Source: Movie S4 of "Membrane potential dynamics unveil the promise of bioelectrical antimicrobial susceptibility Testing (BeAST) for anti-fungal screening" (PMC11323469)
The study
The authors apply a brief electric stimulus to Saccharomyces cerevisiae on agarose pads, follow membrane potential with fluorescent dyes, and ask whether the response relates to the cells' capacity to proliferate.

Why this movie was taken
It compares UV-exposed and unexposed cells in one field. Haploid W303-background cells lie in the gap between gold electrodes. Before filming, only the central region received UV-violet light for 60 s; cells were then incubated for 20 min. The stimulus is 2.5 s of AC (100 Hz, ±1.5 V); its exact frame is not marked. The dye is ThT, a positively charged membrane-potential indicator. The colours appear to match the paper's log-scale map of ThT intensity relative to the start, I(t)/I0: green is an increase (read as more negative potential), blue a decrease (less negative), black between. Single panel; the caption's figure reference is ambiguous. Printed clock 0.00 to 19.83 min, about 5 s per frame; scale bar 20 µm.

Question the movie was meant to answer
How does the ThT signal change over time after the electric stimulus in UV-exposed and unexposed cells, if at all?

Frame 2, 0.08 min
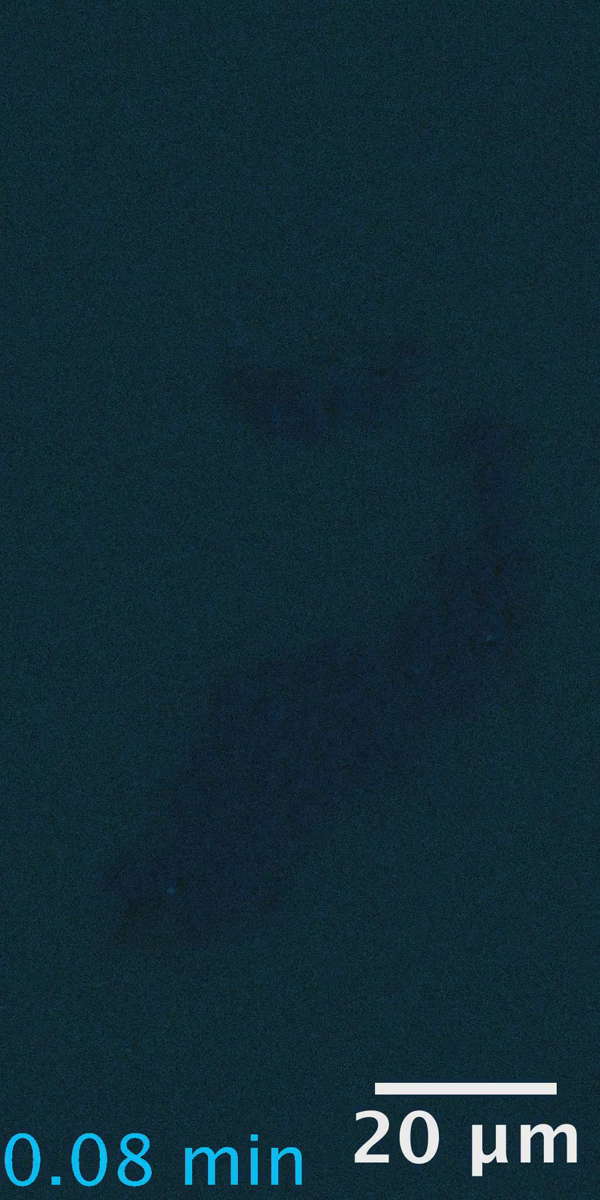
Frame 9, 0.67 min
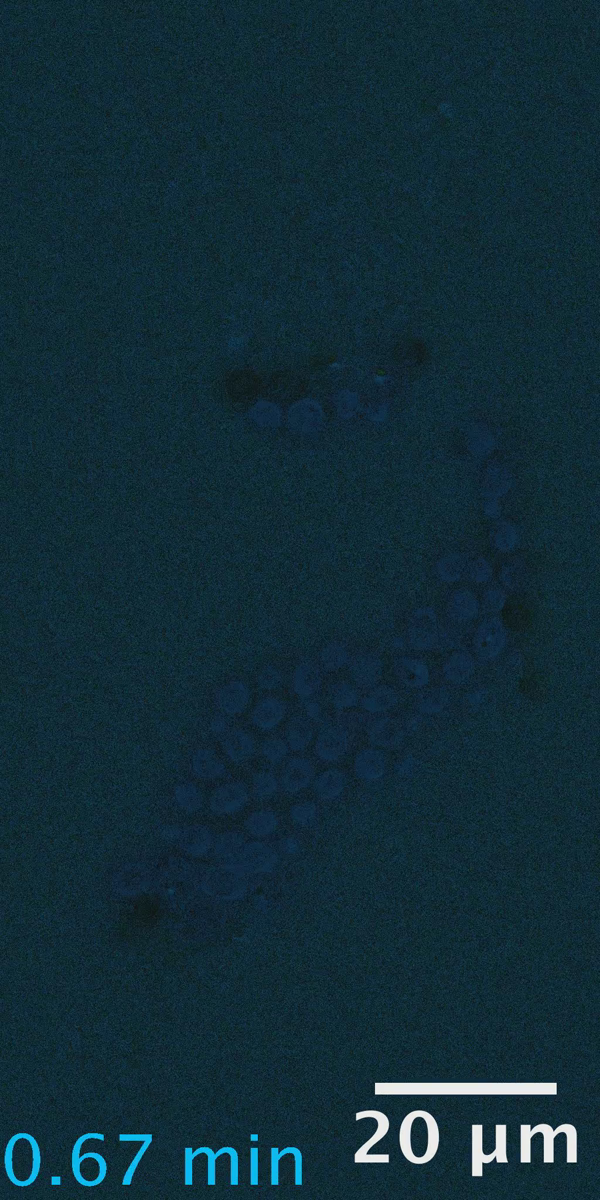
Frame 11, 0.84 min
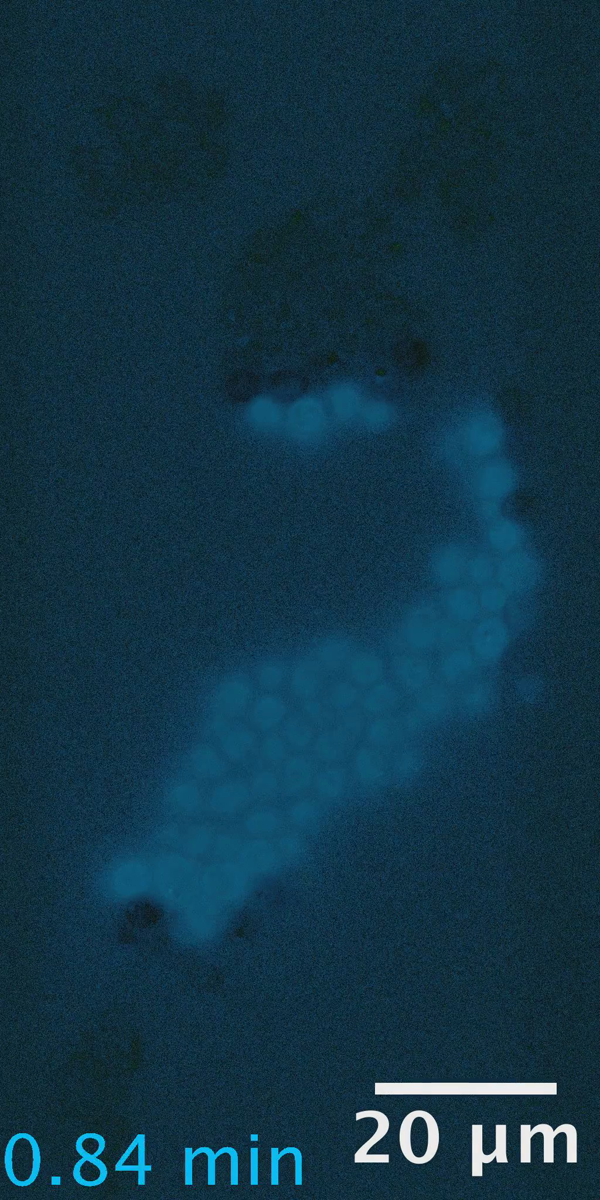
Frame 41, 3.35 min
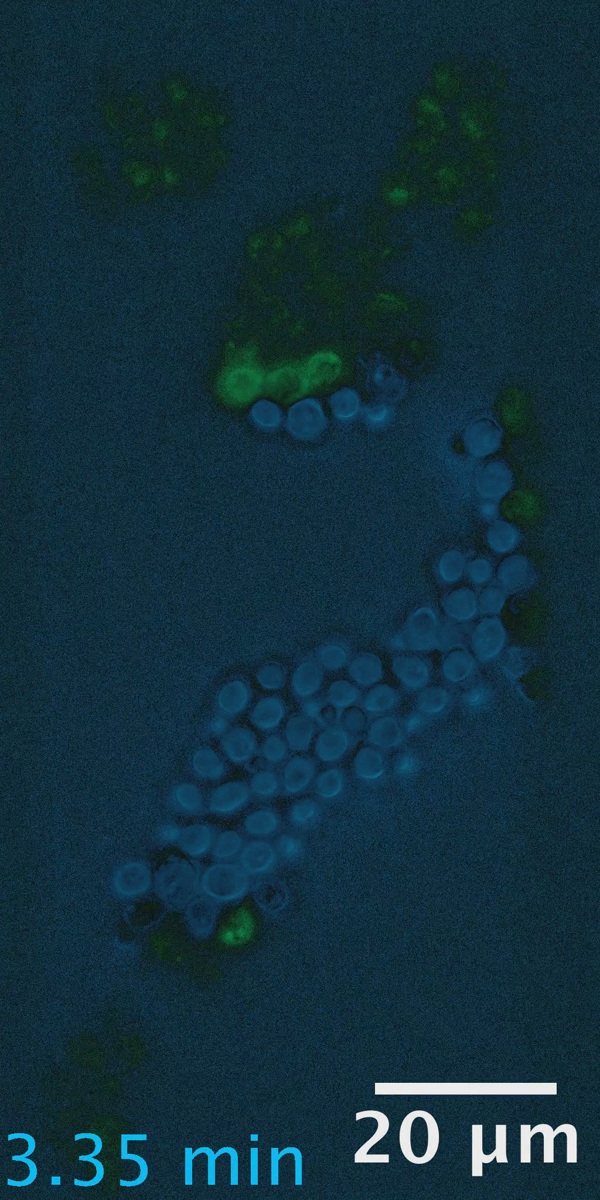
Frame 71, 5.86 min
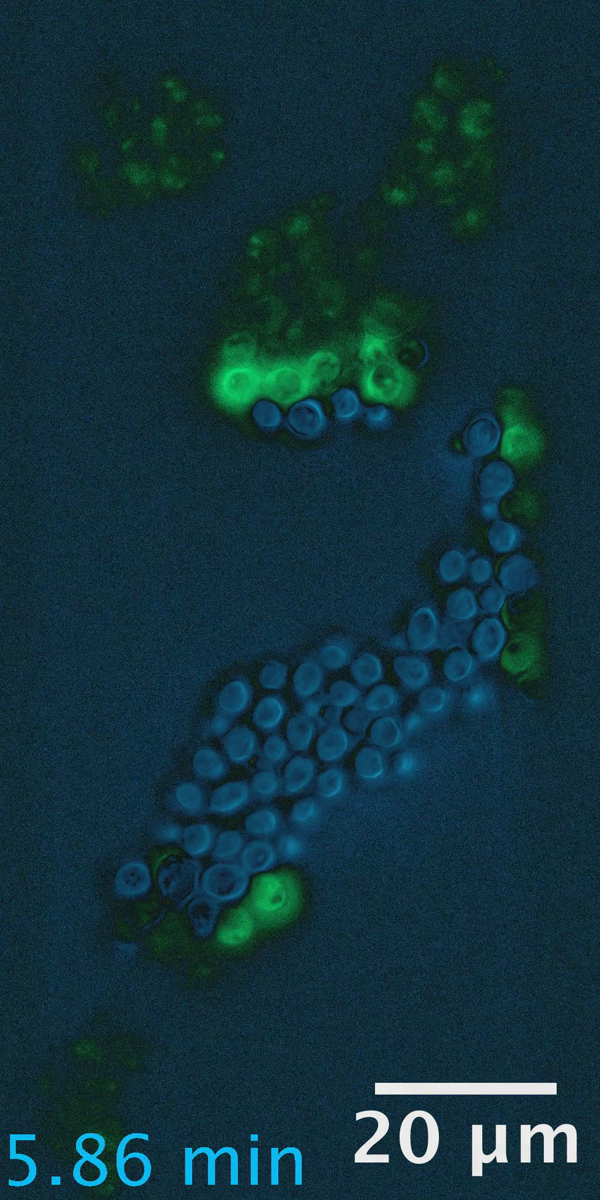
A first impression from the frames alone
Cells that later convert to high ThT already stand apart before the probable pulse. Seen: by frames 7-9, before the sharp central drop, small patches at the left end of the upper row, at its right shoulder and at the lower tip have drifted to slightly above their starting ratio. Distant groups cannot yet be told from the pad. The same positions hold cells that fill strongly later: the left upper-row cell by frames 21-34, the right-shoulder cell by about frames 82-95, and the left lower-tip cells by about frames 82-116. Inference: the border fate may be set by a partial light dose and already under way, so steep filling could be a light-driven change that the pulse only coincides with or accelerates. Being bright enough to rise above noise at the start would also single these cells out.

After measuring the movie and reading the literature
Early border glow does not predict later filling
In one movie, 9 of 21 yeast spots at the edge of a light-damaged patch were already gaining a little dye before the electric shock, but we could not show that this early gain predicts which edge cells later fill with dye.

The test that would settle this, the same light border without a pulse, cannot be run from the available files. What can be tested is whether the early rise exists and whether it predicts later filling.

The rise exists in part of the border. Over the first nine frames, central light-exposed cells lose ThT signal, distant cells stay level with the pad, and some border cells edge upward. I scored the colours and compared cell-sized discs with 400 empty-pad discs. Nine of 21 border discs exceed the pad's 99th percentile, against three of 34 cells elsewhere: the left end and right shoulder of the upper row, the left lower tip, and spots on the arm flank. Image shift at this time is at most 0.3 pixel. Discs were hand-placed and some touch, so the count is approximate. The palette jumps in colour at a ratio of one, so the real change is probably only a few per cent (inferred).

The link to fate was not found. The first reader's examples are correct but selected. Of 12 border discs without an early rise, 11 still fill well, including the fastest of all; two strong early risers on the arm end as weak fillers. Across 21 discs the early score does not track onset or later level (all p > 0.29), and risers do not fill sooner (median frame 75 versus 54, p = 0.34). Against this reading, automatically found cells show a non-significant trend toward prediction (18 cells, rho with onset -0.39, p = 0.11), as does Movie S2 (39 cells, rho 0.26, p = 0.11). A moderate link is not excluded.

The paper holds part of the control. Without a pulse, light-exposed cells decline on average, and one or a few rise to roughly 1.1 before falling back. With a pulse, a minority reach about 2.5-3.7. So steep filling was seen only with the pulse, but whether border cells were in the no-pulse set is not stated.

The authors say rising cells near an electrode moved in unexposed. That may fit the arm flank; I could not check it. Distant unexposed cells do not show the early drift.

The likeliest account, at somewhat under even odds, is a mildly dosed edge state, with filling that needs the pulse. Dose, damage and mechanism are untested. What remains new beyond the source paper is a faint, undescribed pre-pulse drift in one movie.

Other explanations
1. Light-set conversion already under way, pulse only coincident or accelerating (first reader): about 0.15. For: the rise comes first; UL1's colour slope is about 3.4 per frame both before the pulse and in frames 20-60, though the palette jump exaggerates the early one; weak trends in checks. Against: 11 of 12 non-risers fill well, two strong risers fill weakly, and no steep trace in the no-pulse UV panel.
2. Unexposed newcomers: about 0.2. The authors say rising cells inside the region near an electrode moved in during the wait and were not exposed. Could explain arm-flank filling; I could not check cell movement from the low-resolution Fig. 3B. Distant unexposed cells show no early drift (35 cells, 0.1 ± 3.1).
3. Artefact of palette, focus or haze: about 0.2. For: palette jump, no raw data, slow focus change not excluded. Against: shifts of at most 0.3 px before frame 20, discrete patches rather than a uniform halo, 1.25% pad positives.
4. Brightness selection (bright cells simply clear the noise): untested. Pixel noise did not separate pad, exposed and distant cells (4.8, 4.9, 5.1), so the movie gives no brightness measure.

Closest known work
Nearest: PMC11323469 (source, opened): same border converters, a no-pulse UV control and single-cell traces. What is left as new is only the small pre-pulse rise in 9 of 21 border discs. PMC6511025 (passages opened): same assay in B. subtilis, UV-violet in a box, bimodal post-pulse response; no border or pre-pulse rise in the passages read. PMC11928028 (passages opened): E. coli ThT changes under 440 nm light with no electric pulse; same dye, other organism, no border. PMC10679866 (passages opened): ThT plus 405 nm light depolarises HeLa mitochondria; opposite direction. PMC11496653 (passages opened): blue light enhances ThT emission at 488/514 nm but not 458 nm excitation, in tissue; weak match to 438 nm here. PMC12157429 (passages opened; preprint): sublethal peroxide gives yeast with raised SYTO 9 but little propidium iodide; other stress and dye. PMC10532974 (passages opened): ThT in yeast W303; binding and permeabilisation change signal independently of potential.

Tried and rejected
Pre-pulse score as predictor: hand-placed discs null (21); automatic discs a non-significant trend in the first reader's favour (18). Pixel noise as stand-in for starting brightness: uninformative. Movie S2 correlation: rho 0.37, then 0.26 and not significant with separate baselines. Rigid drift as cause: rejected. The border-versus-elsewhere test in a check used a miscounted 10 of 21 and left border cell LL2 in the far group; corrected in a check. Not possible here: matching on raw brightness, or a no-pulse border.

